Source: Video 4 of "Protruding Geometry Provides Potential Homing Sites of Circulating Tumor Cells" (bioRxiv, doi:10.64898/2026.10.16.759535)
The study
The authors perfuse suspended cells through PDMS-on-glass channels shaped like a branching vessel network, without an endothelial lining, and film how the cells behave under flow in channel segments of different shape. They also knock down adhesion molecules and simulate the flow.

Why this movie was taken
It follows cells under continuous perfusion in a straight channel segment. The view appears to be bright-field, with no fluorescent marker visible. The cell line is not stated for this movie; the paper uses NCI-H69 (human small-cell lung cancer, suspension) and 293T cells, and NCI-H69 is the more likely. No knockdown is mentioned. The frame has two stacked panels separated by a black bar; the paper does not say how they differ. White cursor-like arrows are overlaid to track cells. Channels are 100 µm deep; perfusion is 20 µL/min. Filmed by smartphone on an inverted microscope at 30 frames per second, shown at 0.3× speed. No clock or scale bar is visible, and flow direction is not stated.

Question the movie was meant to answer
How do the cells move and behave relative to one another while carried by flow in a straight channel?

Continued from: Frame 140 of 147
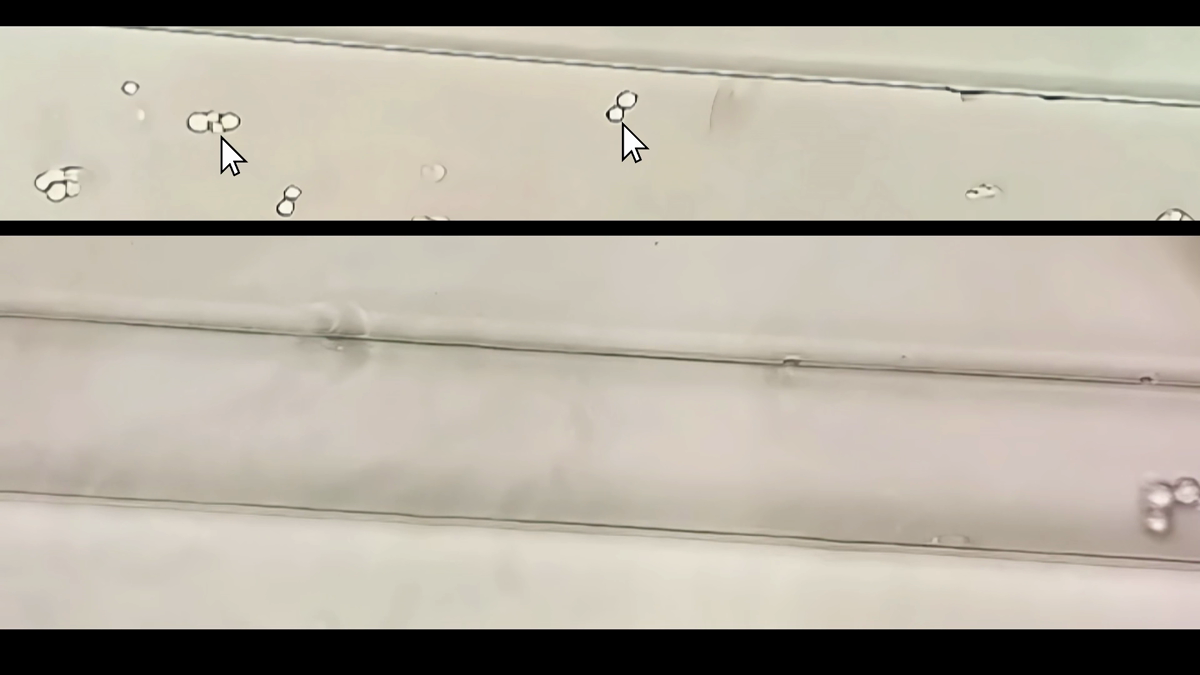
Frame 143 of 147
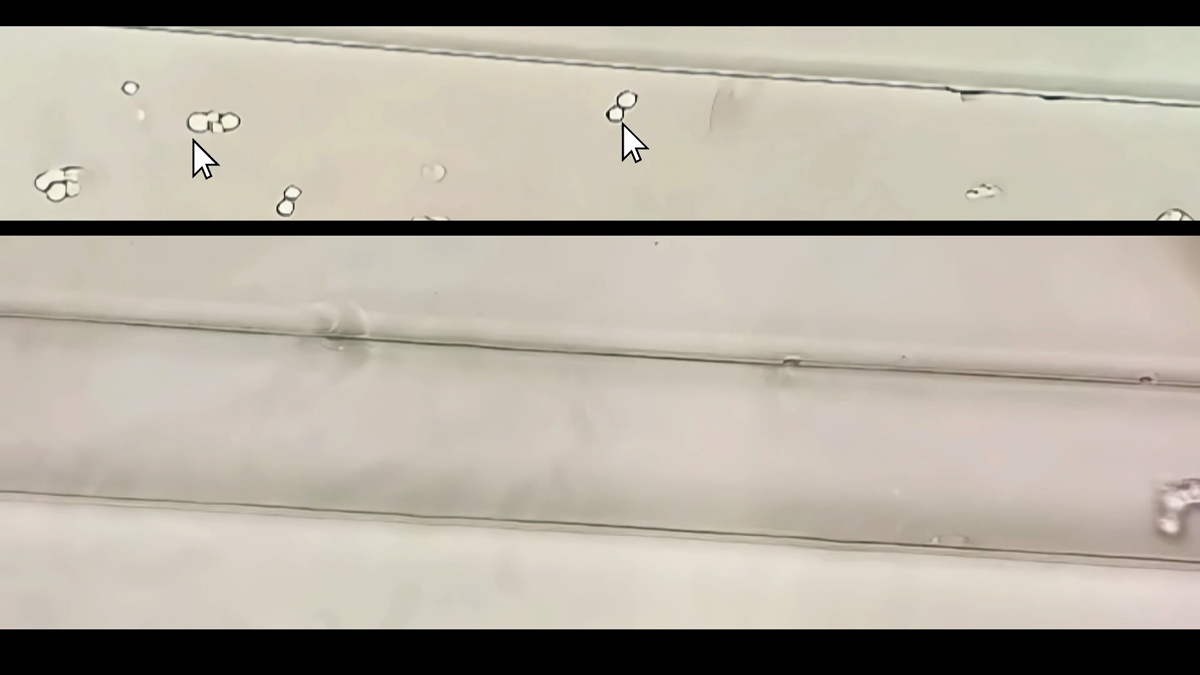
In the lower panel, flow carries the doublet and the single cell to the edge of view in apparent contact, ending the slow approach that has run through the whole movie. The doublet's mid-channel cell now meets or overlaps the single cell in one continuous, blurred outline. That mid-channel cell seems to move slightly ahead of its partner nearer the side wall, as the lateral velocity gradient predicts, and the two stay joined. Nearly matched speeds should give surface adhesion molecules more time to engage than the fast passes in the upper panel did. But the single cell is already cut off at the edge, so shared motion cannot be followed: this is a probable contact, not a demonstrated capture.

Every upper-panel cell holds exactly its position and arrangement while only the overlaid arrow moves. That panel has repeated one picture in three throughout the movie, so the cells have not arrested or adhered to the bare wall, and this step adds no evidence about the clusters.

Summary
Suspended cells, probably NCI-H69, travel through an unlined channel singly and in groups. Flow carries them at different speeds, shear turns the groups, and cell-cell contacts probably resist separation. All tracked groups were already assembled when first seen; where they formed is unknown. If the stated 30 frames per second and 0.3× playback hold, the movie covers only about 1.4 seconds of real time.

The four-cell cluster folds, opens and refolds (frames 10–140). Its members sometimes overlap, but none is seen leaving. The triplet probably tumbles end over end twice: it folds and reopens with its smaller end cell at the rear (frames 6–26), then collapses to a compact outline near frame 73, reopens by frame 80 with that end leading again, and leaves view intact by frame 100. The near-wall doublet swings both ways about crosswise in one smooth cycle of about 98 frames, roughly one second, keeping contact. The lower single cell rolls over a similar time, as its small attached body passes from leading to trailing side and back to leading (frames 60–133). These movements suggest rotation largely through the channel depth.

A large aggregate overtakes a slow pair (frames 110–126) without binding. In the lower panel, a doublet gains on a single cell, from about three cell diameters between centers at frame 1 to touching outlines at frames 140–143. No cell visibly arrests on the bare wall. The upper panel repeats one picture in three throughout, so its stalls and jumps are playback effects.

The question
The movie answers this partly. Cells and groups move along the channel at different speeds, pass one another, and rotate. Existing groups stay together while their members change position, shown best by the triplet (frames 6–26 and 66–86) and four-cell cluster (frames 73–140). Fast passes do not form lasting groups: the aggregate and slow pair separate at frames 120–126, and a pale fragment passes the four-cell cluster (frames 126–140).

The clearest candidate for new association is in the lower panel, but shared motion after contact is not seen. Whether cells newly aggregate in a straight channel therefore stays open, as do depth, absolute flow speed, adhesion molecules and the panels' difference.

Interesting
1. *Groups can outrun single cells.* The lower doublet moves about 1.2 times as far as the single cell between frames 1 and 110, and the four-cell cluster likewise about 1.2 times as far as the lone cell. The near-wall doublet is slower than that cell, so grouping alone is not enough. Groups near the channel floor may extend into faster fluid, promoting catch-up. The difference is clear; the cause is a guess. Test by measuring speed, size and height together with depth-resolved imaging.

2. *Contacts seem to act as hinges in the cluster, while the doublet may turn as one body.* The doublet's smooth swing resembles the periodic orbit known for elongated bodies in shear; the four-cell cluster instead rearranges repeatedly without visible separation. Junctions may be few, compliant or mobile. I am fairly confident of pivoting, less of the junction type; NCI-H69 is known to express much NCAM and little cadherin (PMC1977548). Pairs may also be sister cells rather than captured neighbours. Test by imaging labelled membranes and junction proteins, with calcium chelation or adhesion-molecule knockdown at stepped shear.

3. *Capture may need slow encounters.* The fast passes fail, while the slow approach reaches apparent contact. Bond formation may be limited by contact time, but confidence is low: the fast passes were probably at different depths and the slow one reaches the edge of view. Test by following many depth-matched encounters downstream, varying approach speed and adhesion.

